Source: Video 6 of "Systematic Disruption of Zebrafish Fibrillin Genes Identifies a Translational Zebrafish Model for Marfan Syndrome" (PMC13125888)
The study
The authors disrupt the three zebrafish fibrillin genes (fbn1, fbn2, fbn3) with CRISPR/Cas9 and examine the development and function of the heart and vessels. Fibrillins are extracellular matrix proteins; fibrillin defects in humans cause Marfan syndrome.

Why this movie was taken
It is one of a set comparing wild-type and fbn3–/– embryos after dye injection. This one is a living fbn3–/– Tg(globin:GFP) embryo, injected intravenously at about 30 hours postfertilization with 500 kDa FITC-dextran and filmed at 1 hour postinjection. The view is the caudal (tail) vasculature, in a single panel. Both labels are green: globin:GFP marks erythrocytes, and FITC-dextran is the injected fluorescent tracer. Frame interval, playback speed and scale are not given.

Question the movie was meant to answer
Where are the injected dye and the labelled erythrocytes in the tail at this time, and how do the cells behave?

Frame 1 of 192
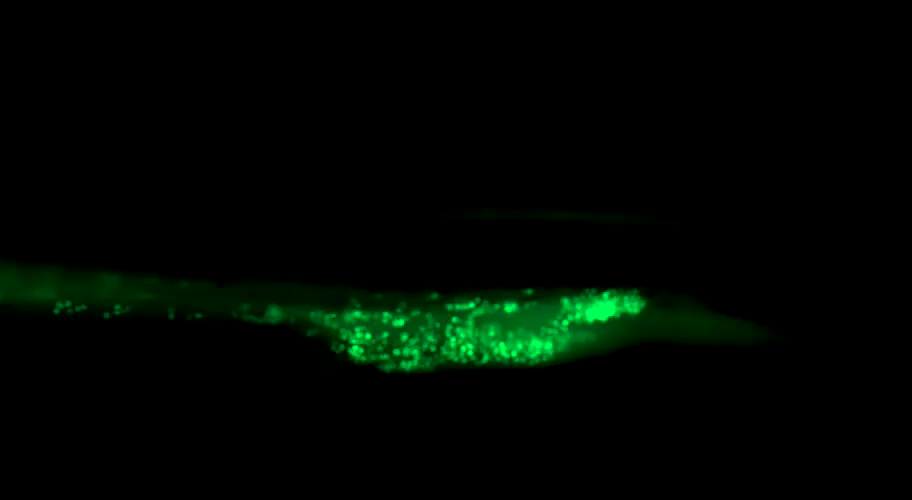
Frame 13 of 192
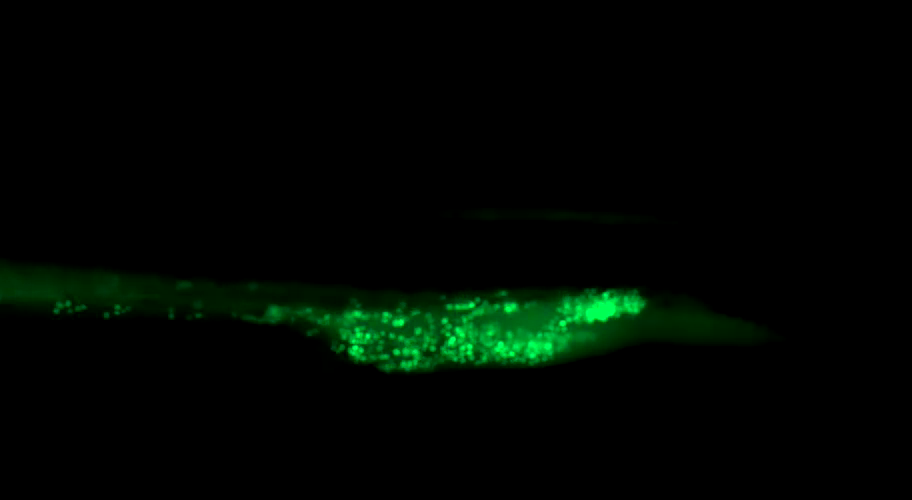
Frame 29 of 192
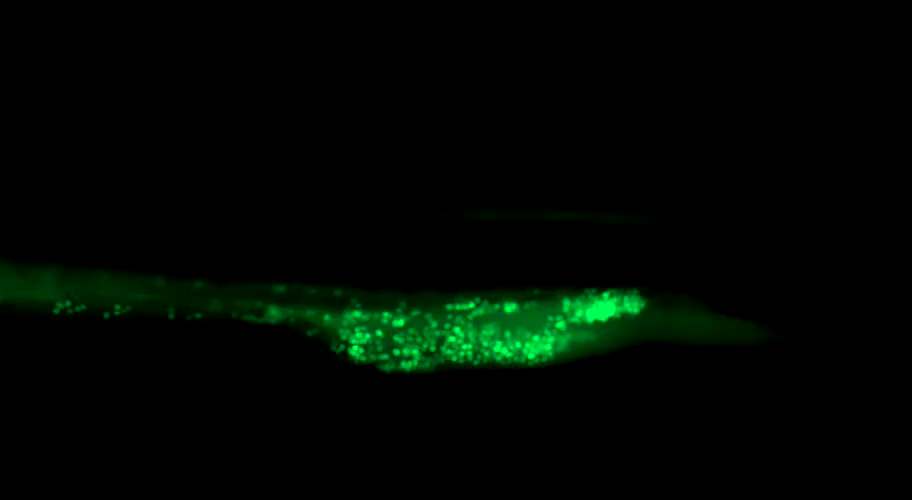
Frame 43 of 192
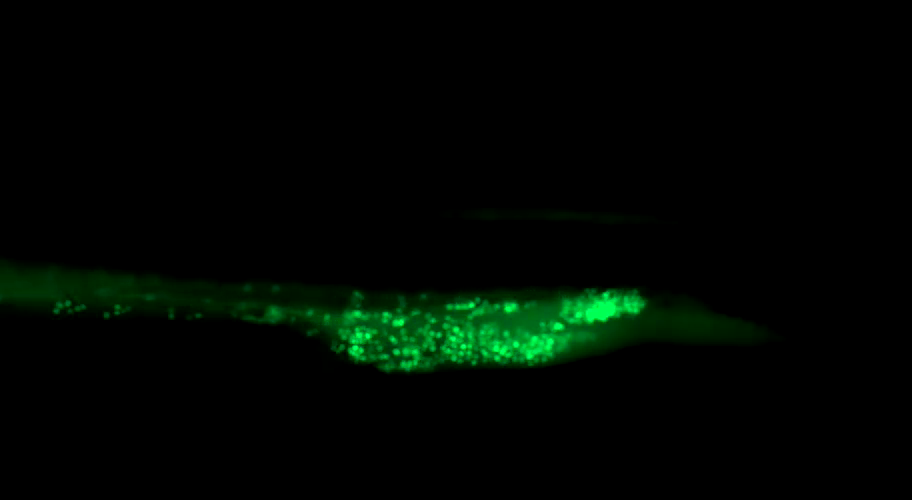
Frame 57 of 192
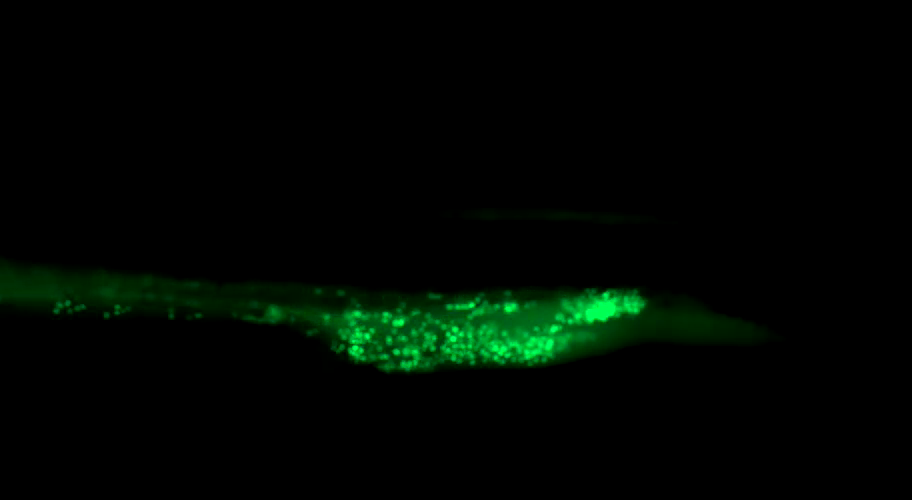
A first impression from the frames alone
The fixed cells may be blood-island erythroid cells that never entered circulation, not trapped or escaped blood. Seen: large groups of round labelled cells hold their places beside flowing blood and gain no visible newcomers. Known: the ventral tail just behind the yolk extension holds the posterior blood island at about this age, and primitive erythroid cells must detach from vessel and tissue attachments to enter circulation, a step that depends on metalloprotease activity. Inference: the notes weighed only trapping and extravasation. Failed or late release of resident cells fits equally, and would also leave the artery cell-poor. An altered matrix could plausibly affect it, but this movie has no control.

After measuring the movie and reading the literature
Fixed blood cells in mutant tail: origin unknown
In one fibrillin-3 mutant zebrafish embryo, dozens of labelled blood cells in the swollen tail stay still beside flowing blood, but the clip cannot tell whether they never left their birthplace, got stuck in the baggy vein or leaked out of it.

First, what could not be tested: no footage before circulation, no lineage label, no vessel-wall marker, and no readable wild type. The origin of the still cells is therefore undecided.

The still cells themselves are real in this one embryo. The stage does not drift, and the four fixed groups keep their pattern at 0.96-0.98 over 180 frames, while the adjacent ventral pool falls to 0.38 and the artery to 0.40. Of 68 resolved spots in those groups, 66 persist, one is lost and two are new; in the pool only 11 of 43 persist. Tracking gives 67 stationary full-length tracks beside 79 clear movers. Against the reader's wording, the ventral-most cells of the posterior swelling are mostly slow movers, the anterior cluster beside the vein lane holds only 0.83, and the core of the dense mass is saturated, so only its fringe is proven still.

The reader's suggestion is biologically reasonable. Primitive erythroblasts enter circulation at 24-25 hours and erythroid cells are normally still in the posterior blood island at about 28 hours; this embryo is about 31 hours old. But the same fact makes some leftover cells ordinary. A specific release defect needs fewer such cells in wild type, and the matched movie is too bright with dye to identify any. Few newcomers in one short clip says little about cells that may have settled hours before.

Rivals remain. The authors report a cavernous, leaky vein with early dye leakage and leaked erythrocytes at three days. I saw no cell cross a wall and verified none joining a fixed group; the one tracked candidate was an identity swap, although a moving cell did come up against the fixed cluster and lane cells slowed there, a hint of trapping. The slow pool shows that poor flow can hold blood in this vein. Raised mmp9 and mmp13 transcripts give no support to a protease shortage, but are not the decisive test.

Figure 4B displays these cells while discussing only dye; I found no mention of blood-island retention in the passages searched. The nearest paper opened reports red cells accumulating in a poorly developed caudal vein plexus after slc39a5 loss; what remains new is only a count in one fbn3 embryo. The metalloprotease precedent was not found.

Verdict: observation confirmed, origin undecided. Most likely, ordinary late blood-island cells are mixed with trapped or leaked cells. Failed release is a fair, untested hypothesis at about 10-12%.

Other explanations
(1) Extravasated circulating cells, the authors' account of older tails: about 20%. For: leaked dye at 1 hpi and erythrocyte leakage at 72 hpf; fixed spots below the vein along the yolk extension. Against: 0 cells seen crossing a wall; cell leakage not shown by the authors at this age. (2) Once-circulating cells trapped or clotted in the lumen: about 12%. For: slow pool; a moving cell comes up against the fixed spot at (368,336) about frames 102-141 and several lane cells slow at that edge; clots occur in the caudal vein of another mutant. Against: 0 verified flowing cells joined a fixed group; the tracked candidate there was an identity swap onto a spot present in frame 1. (3) Mutant-specific failed or late release, the reader's idea: about 12%. For: right place and age; only 2 new spots. Against: no readable wild type, so no excess shown; mmp9, mmp13a and mmp13b are up in mutant RNA, which gives no support to protease shortage, though they are not shown to be the relevant proteases; some fixed spots lie outside the usual island. (4) Artefact of display or compression: about 1%; the same tests detect adjacent movers.

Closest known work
Nearest opened: PMC7653363 (slc39a5, passages): Tg(globinLCR:eGFP) cells accumulate in the poorly developed caudal vein plexus with normal total red-cell number. Same kind of picture; different gene, and no release claim in the passages read. What is left as new: only a count of fixed versus moving cells in one fbn3 mutant at about 31 hpf. PMC13125888 (source, opened): same embryo type; dye leak and, later, erythrocyte accumulation. PMC10706262 (opened at passages): no heartbeat, vein inflated and filled with blood cells at 48 hpf. PMC8594921 (opened at passages): smarca5 red cells clump in the plexus from about 40 hpf, tracked by time-lapse. PMC5003831 (opened at passages): entry at 24-25 hpf; labelled cells in circulation and posterior blood island at about 28 hpf. PMC8564058 (opened at passages): sac-like vein, slow flow. PMC10415360 (opened at passages): entry at about 25 hpf. The metalloprotease release paper was not found and the earlier fbn3 mutant papers were not found (20, 32, 33); both unread.

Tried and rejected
Arrest and release search: 6 'arrests' and 1 'release' flagged; five arrests are in the slow pool, where identity is unreliable, the sixth is an identity swap, and the 'release' lies in a vein lane full of passing cells. So 0 verified of either; jammed cells at (368,336) remain a hint of arrest. Wild-type control: rejected, about 1345 px clipped, frame changes about 0.01 grey levels, 102-113 texture spots that are not identifiable cells. Heartbeat as clock: no clean period. Pool filling: intensity 134.3 to 136.9 and counts 44-52 without steady rise; in single frames 43 spots at first and 54 at last, and a slightly different window gave 145.8 to 149.4; a small gain is not excluded. Later file numbering probably shifted by one, since mmc12 looks like a neutrophil movie.

